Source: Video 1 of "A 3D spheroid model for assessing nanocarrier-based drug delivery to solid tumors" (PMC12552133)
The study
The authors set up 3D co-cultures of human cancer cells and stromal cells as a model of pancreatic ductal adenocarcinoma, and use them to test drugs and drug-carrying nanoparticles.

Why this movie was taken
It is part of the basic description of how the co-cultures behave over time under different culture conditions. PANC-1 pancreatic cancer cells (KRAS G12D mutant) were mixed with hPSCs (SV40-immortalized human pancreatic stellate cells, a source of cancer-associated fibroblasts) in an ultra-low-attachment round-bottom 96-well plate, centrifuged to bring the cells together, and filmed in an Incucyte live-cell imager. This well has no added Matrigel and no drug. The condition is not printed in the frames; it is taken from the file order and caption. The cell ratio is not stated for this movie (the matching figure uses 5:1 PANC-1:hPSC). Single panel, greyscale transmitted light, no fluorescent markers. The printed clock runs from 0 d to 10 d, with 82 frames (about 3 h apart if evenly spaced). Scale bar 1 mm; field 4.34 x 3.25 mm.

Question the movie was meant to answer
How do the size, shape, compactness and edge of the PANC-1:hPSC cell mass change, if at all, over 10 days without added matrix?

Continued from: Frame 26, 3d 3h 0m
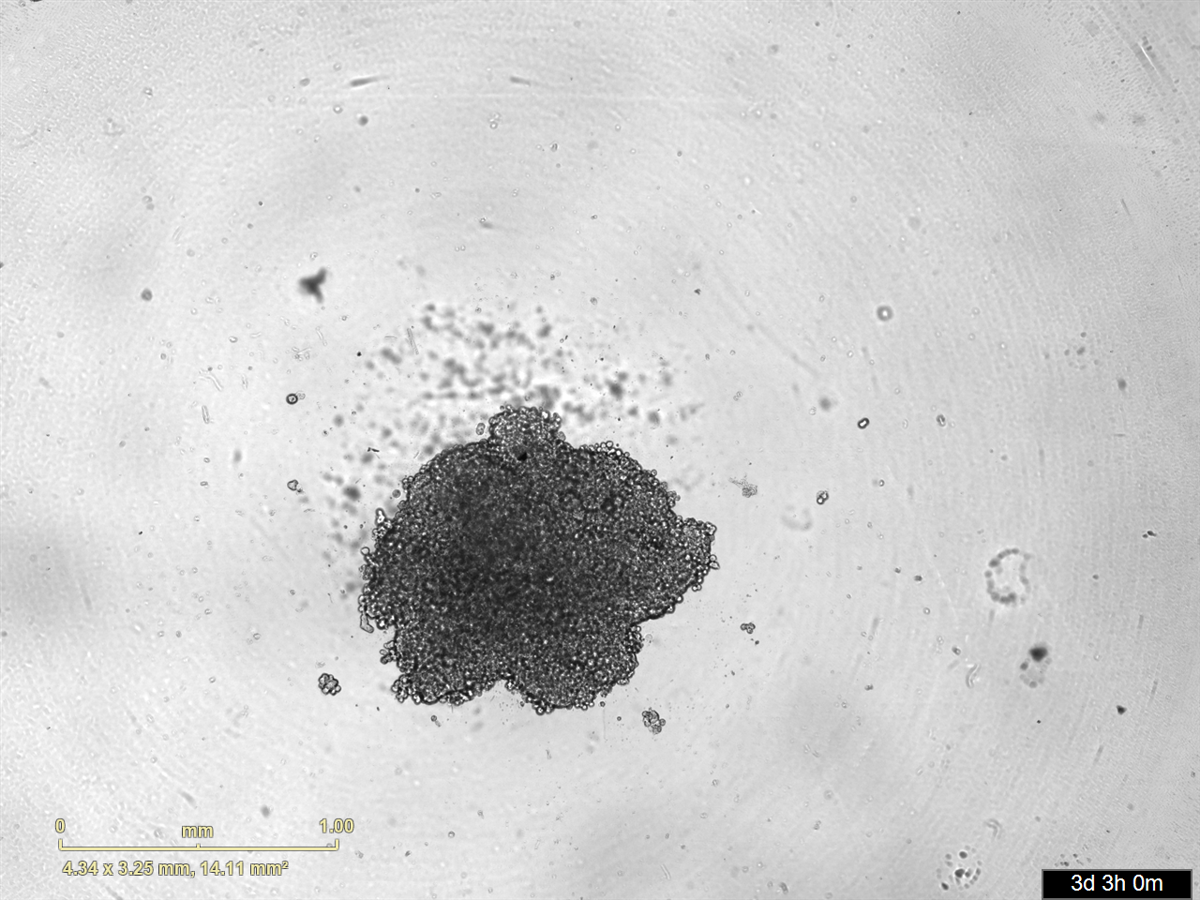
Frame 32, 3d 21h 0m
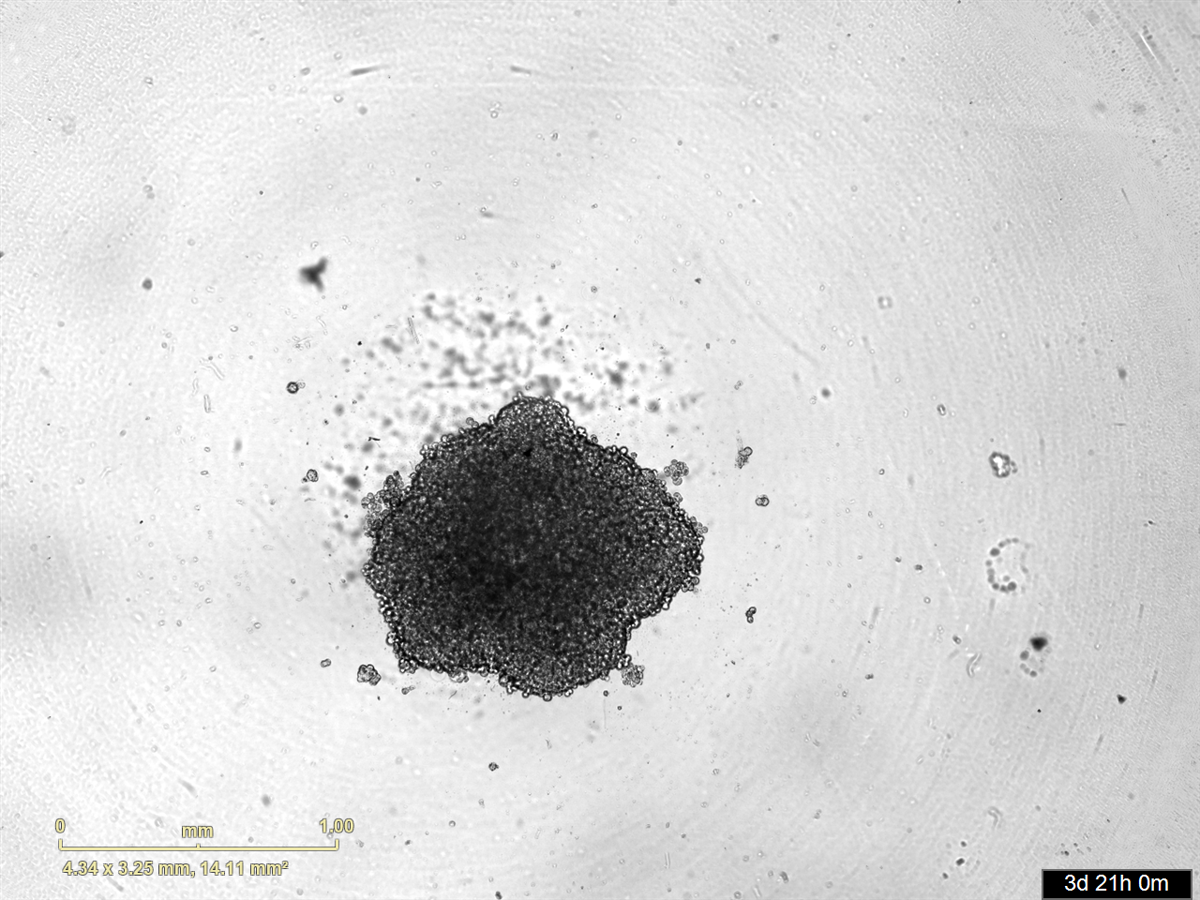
The tissue is now reshaping more than it is shrinking. The overall footprint slips only from about 1.3 × 1.1 to 1.2 × 1.1 mm, while the right-hand knob broadens into a blunt corner, the upper flap merges into sloping shoulders, and the lower clefts become shallower. Cell rearrangement under tissue-scale surface tension probably drives this, with adhesion and cortical actomyosin favouring fewer exposed edges. The interior darkens progressively, consistent with further thickening and packing; division could contribute, and cell death cannot be excluded.

The rim is less secure than its smoother outline suggests. From 3d 12h, loose groups of rounded cells bulge from the upper-right and upper-left margins, and the right one looks barely attached by 3d 18h. They may be weakly adherent or dying cells being squeezed out, though whether they will leave is unclear.

The two free clumps below each move about 0.15 mm inward; the right one now touches the mass but has not visibly fused.

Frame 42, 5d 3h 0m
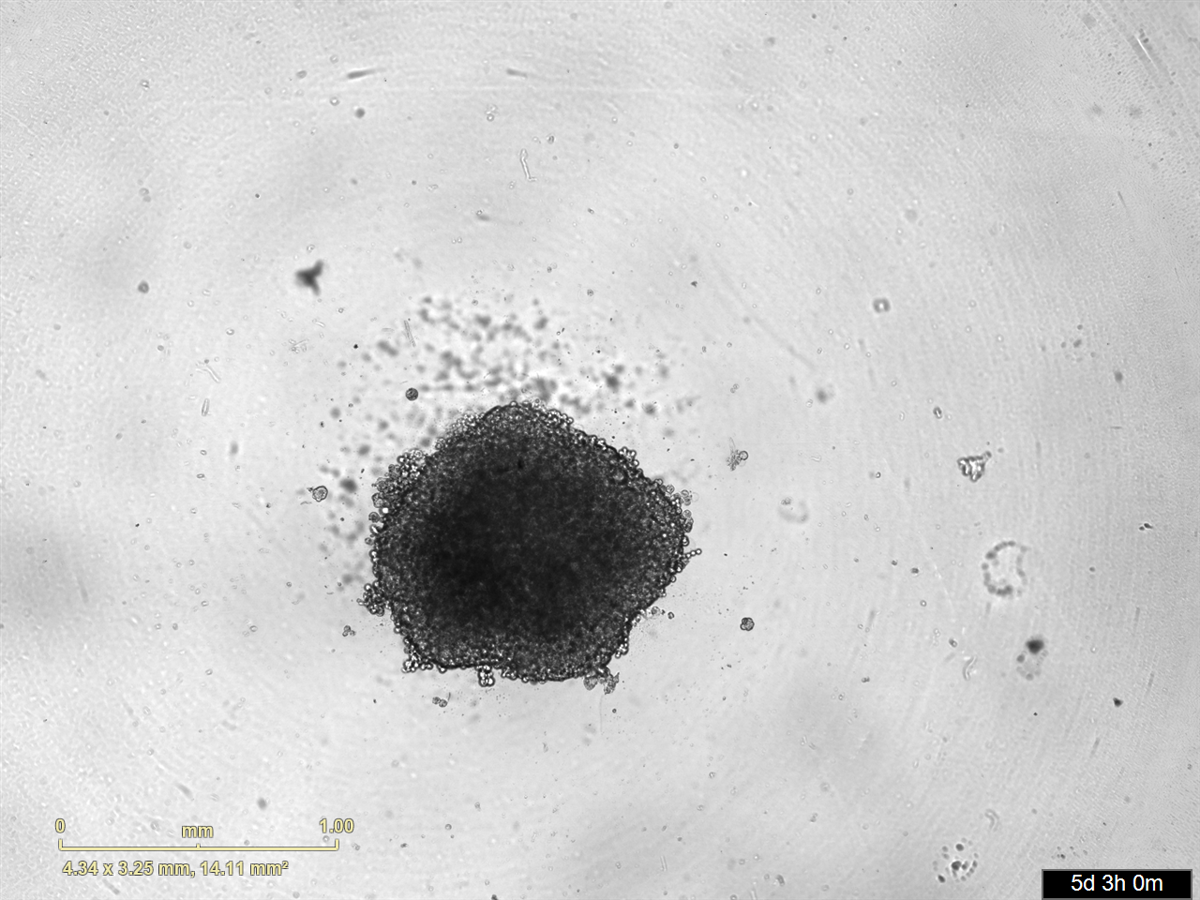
The cell mass is still compacting slowly while its corners round up. Over 30 h the footprint shrinks from about 1.2 × 1.1 to 1.15 × 1.0 mm, the pointed upper knob sinks into a broad dome, and the lower clefts flatten. The centre darkens further against a paler rim, consistent with cells piling into a thick core. Surface tension from adhesion and cortical actomyosin probably still drives this, perhaps helped by stellate-cell matrix. Any division does not yet outpace compaction, and neither hypoxia nor death can be read from darkness.

The rim remains a loose coat of round cells. The upper-left group persists as a shoulder, and the upper-right group is pressed nearer the edge rather than clearly shed. The lower-left clump touches the mass by 4d 3h and is absorbed within hours, whereas its lower-right counterpart remains a distinct appendage, so contact alone does not ensure fusion.

What appears to be one free clump nears the upper-left margin, then moves away by 4d 18h, suggesting fluid drift alongside the sliding I favoured.

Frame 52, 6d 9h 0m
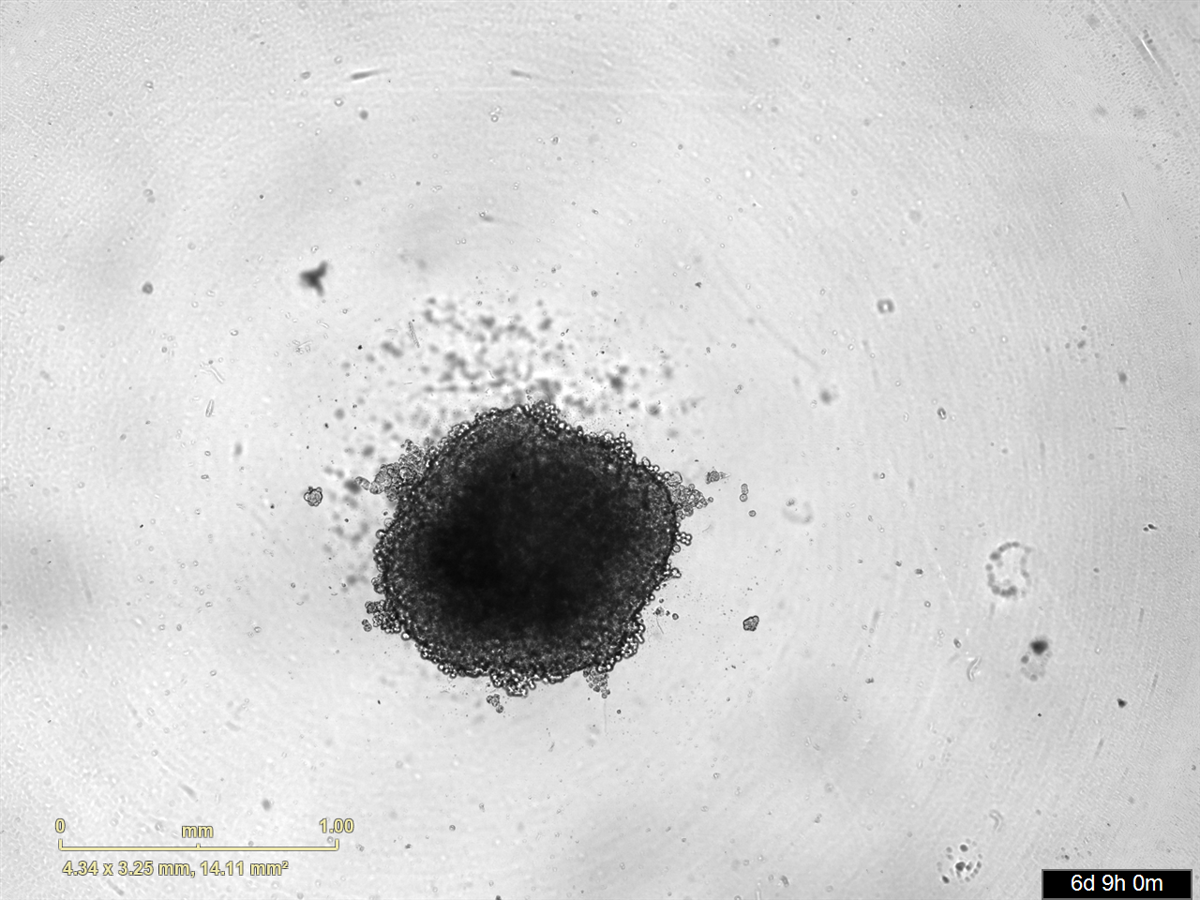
The cell mass has become a nearly round body beneath a loose coat of cells. The right-hand point and lower corners round off, so its width eases from about 1.15 to 1.1 mm while its height stays just above 1.0 mm and its projected area holds at about 0.85 mm². Rounding without general shrinkage suggests that cells are rearranging under tissue surface tension while compaction stops; division could be offsetting some of it. The dense centre darkens slightly more, which still cannot distinguish packing from death.

The rim is becoming two-layered, with a smoother, continuous boundary outside which beads of round cells cling. These outer cells are probably less cohesive, being divided, dying or simply poorly adherent. The upper-left shoulder loosens outward into a ragged flap from 5d 9h, but stays attached.

A free clump from the right travels about 0.8 mm in 9 h, pauses, then meets the right margin by 6d 0h. It remains a loose, spreading patch there, as the lower-right appendage does, so attachment still does not ensure integration.

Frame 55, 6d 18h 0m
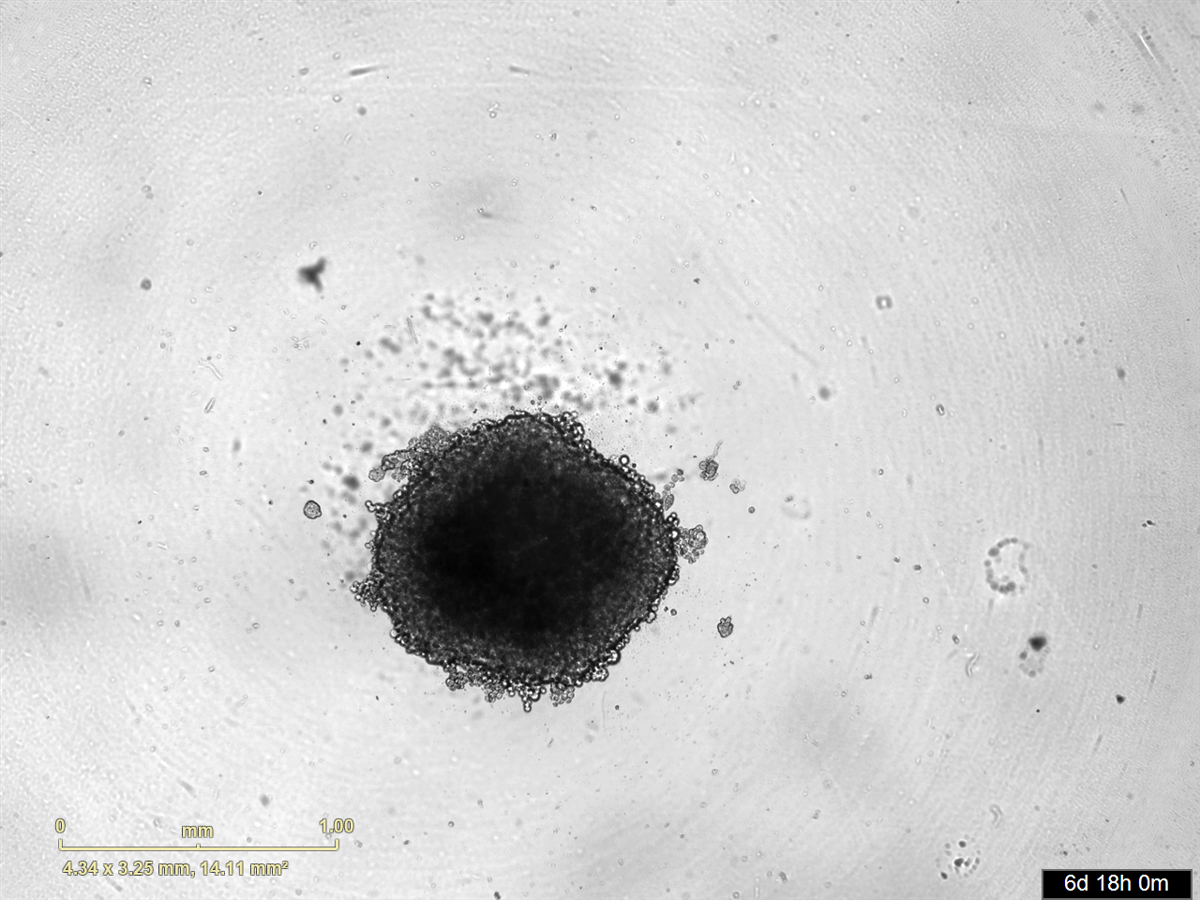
The cell mass now behaves as one mechanically connected body: it turns clockwise by about 13° with little change in size, about 1.1 × 1.0 mm. The patch at the right margin, the upper-left flap, the upper knob and the lower appendages all shift the same way around the rim, while marks on the plastic stay put. Coordinated turning points to solid links among the cells and to little anchorage to the plastic. Fluid drift or uneven weight on the curved well probably drives it; active collective migration is possible but cannot be shown here.

The steady footprint suggests that compaction has nearly stalled or is balanced by division. The loose coat remains and is carried along by the core, so even its ragged flaps are attached. The right-hand patch gathers from a spreading fringe into a small bud, showing local cohesion without full fusion. A free clump to the lower right slides about 0.1 mm inward.

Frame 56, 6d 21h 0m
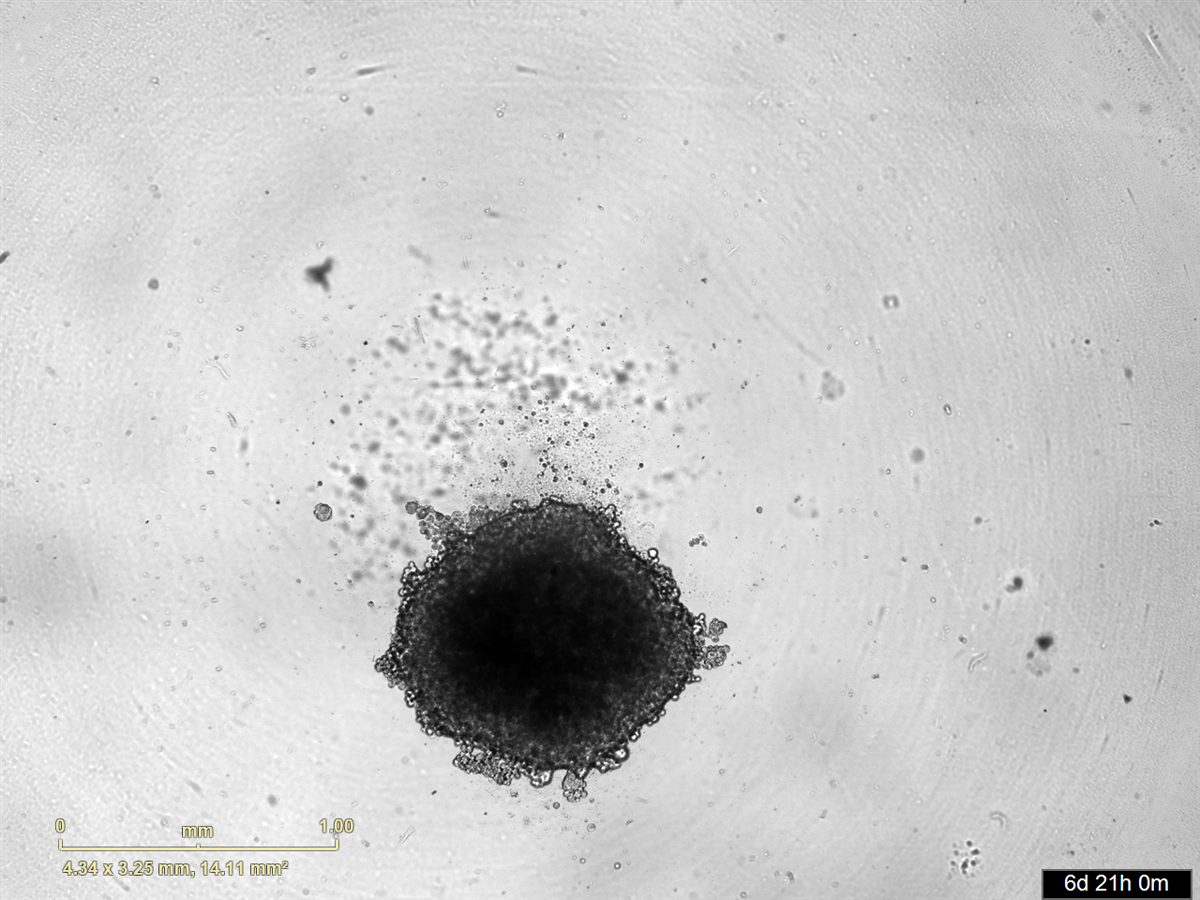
The cell mass has slid about 0.3 mm across the well as an intact body, turning roughly another 5° clockwise, while marks on the plastic stayed fixed and the free clump to its left barely moved. Its size stays near 1.1 × 1.0 mm, so the links within the core withstand the displacement and anchorage to the plastic must be weak; the loose flaps are carried along. A shift this large within 3 h is probably passive, perhaps from plate handling or a medium change, rather than collective migration.

The move exposes what the mass had covered: a patch of dark, rounded particles, mostly 10–25 µm across, among fine granules. They lie in the same focal plane as the cells, unlike the blurred marks on the plastic nearby, and are probably dead cells and fragments shed from its underside. Losses of this kind would have been hidden beneath the mass, so a steady footprint could reflect division offset by loss.

The right-hand bud now has a second clump beside it, probably a free one met during the slide.

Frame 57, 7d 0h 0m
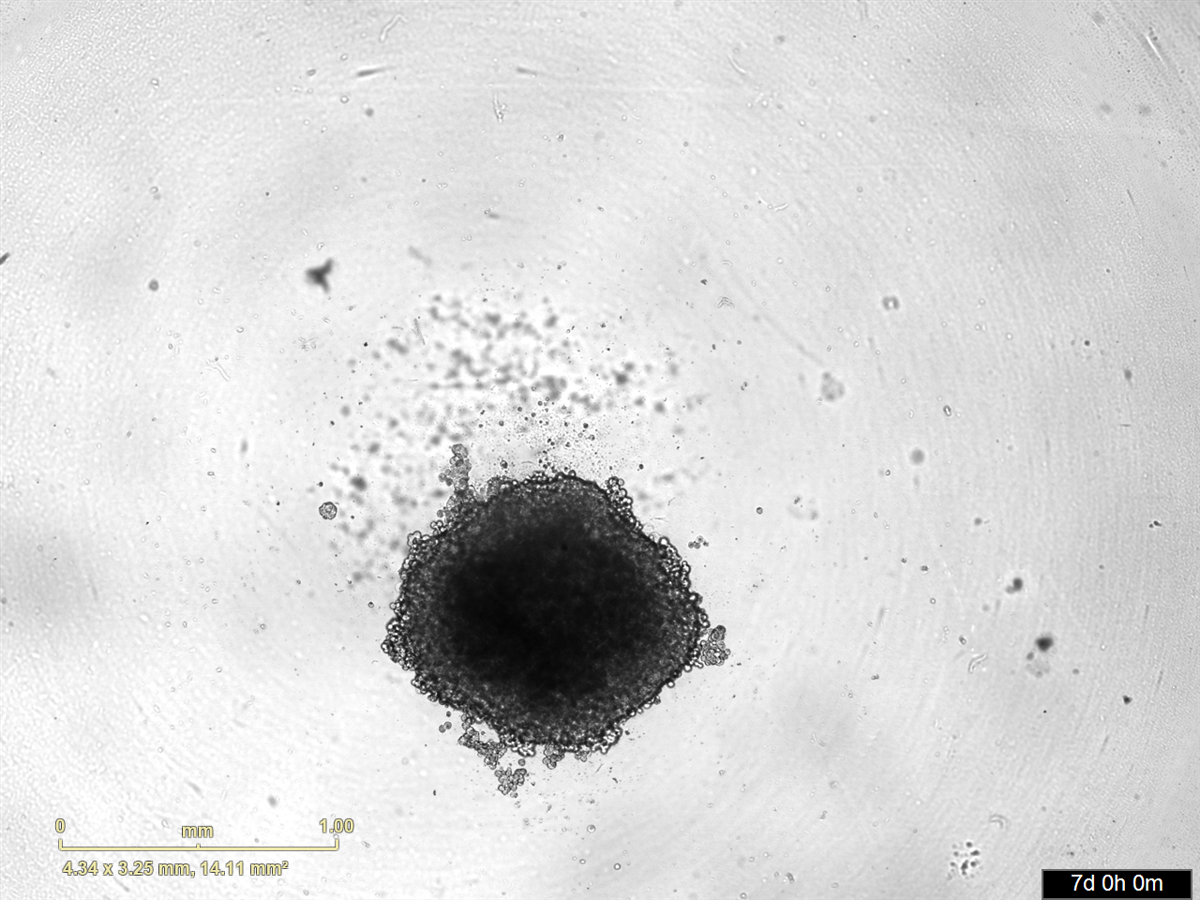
The cell mass is drifting back toward where it sat before the slide. It moves about 0.1 mm while keeping its size near 1.1 × 1.0 mm, and starts to re-cover the particles on the floor, which stay in place. A slower return after an abrupt jump fits a body settling toward the low point of a round well, supporting passive displacement over migration.

The core holds together, but its loose coat is less secure. The upper-left flap swings clockwise about its base until it points outward, while the lower left fringe peels away, opening gaps. A clump there, probably the former lower appendage, now hangs by few or no visible contacts. Appendages on opposite sides shift in the same rotational sense, further than the core, which turns only about 5°, so fluid swirl or drag is probably bending weak attachments.

By contrast, the two clumps at the right margin have drawn together into one bud, so peripheral cells can still adhere to each other.

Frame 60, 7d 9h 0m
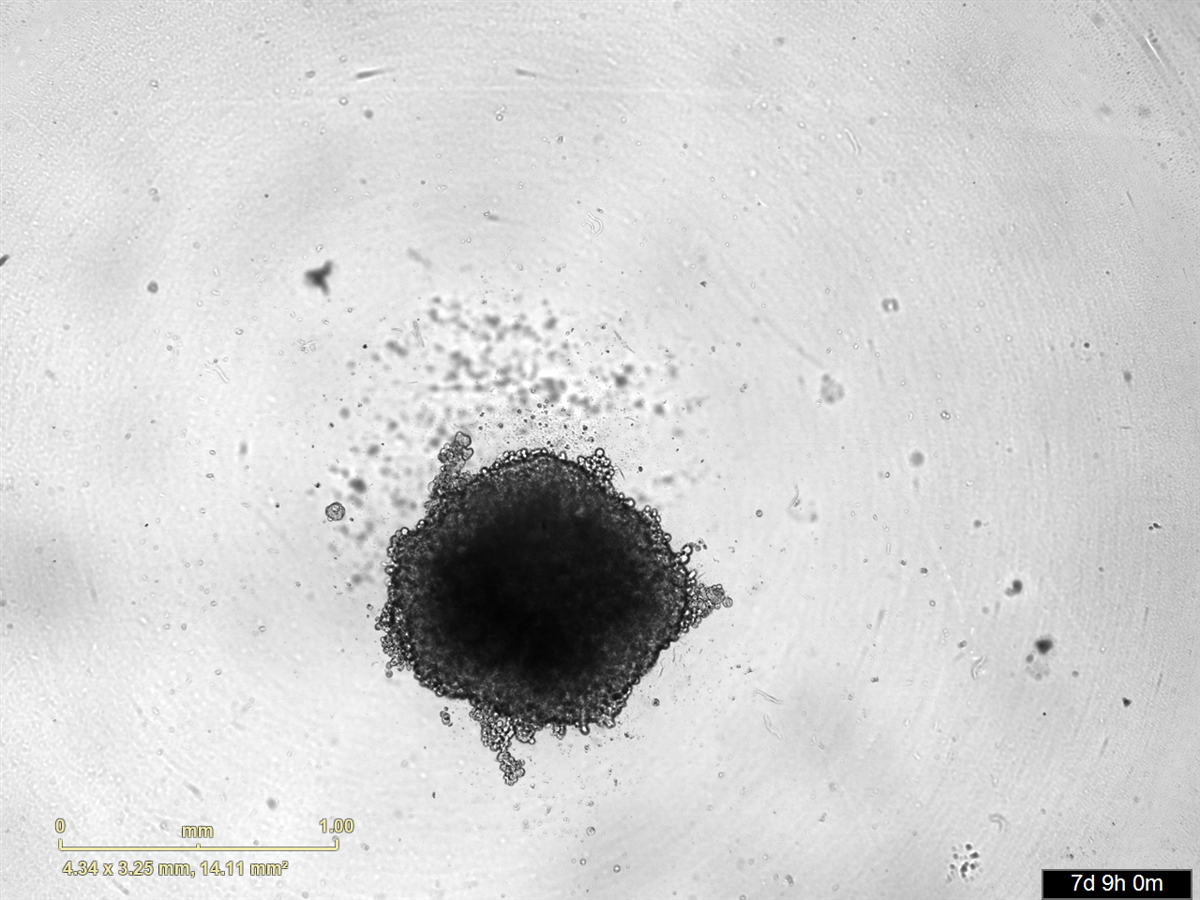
The cell mass is still creeping back toward its former place, now more slowly: about 0.1 mm over 9 h, against the same distance in the previous 3 h. It re-covers more of the floor particles with little change in size, near 1.1 × 1.0 mm. A slowing return fits passive settling, and the steady footprint still hides any balance between division and loss.

The loose coat is remodelling and partly reattaching. The lower clump separates visibly by 7d 3h, while the fringe above it gathers into a lobe; by 7d 6h the two are linked, and by 7d 9h they form a tail. Its tip hardly moves as the core recedes, so the linking cells are probably being drawn out. The upper-left flap thickens into a club, suggesting local adhesion and contraction.

The right-hand bud loosens, then becomes a pointed projection, so its merger was less stable than I implied. This need not be invasion: its cells remain rounded, and there is no added matrix to invade.

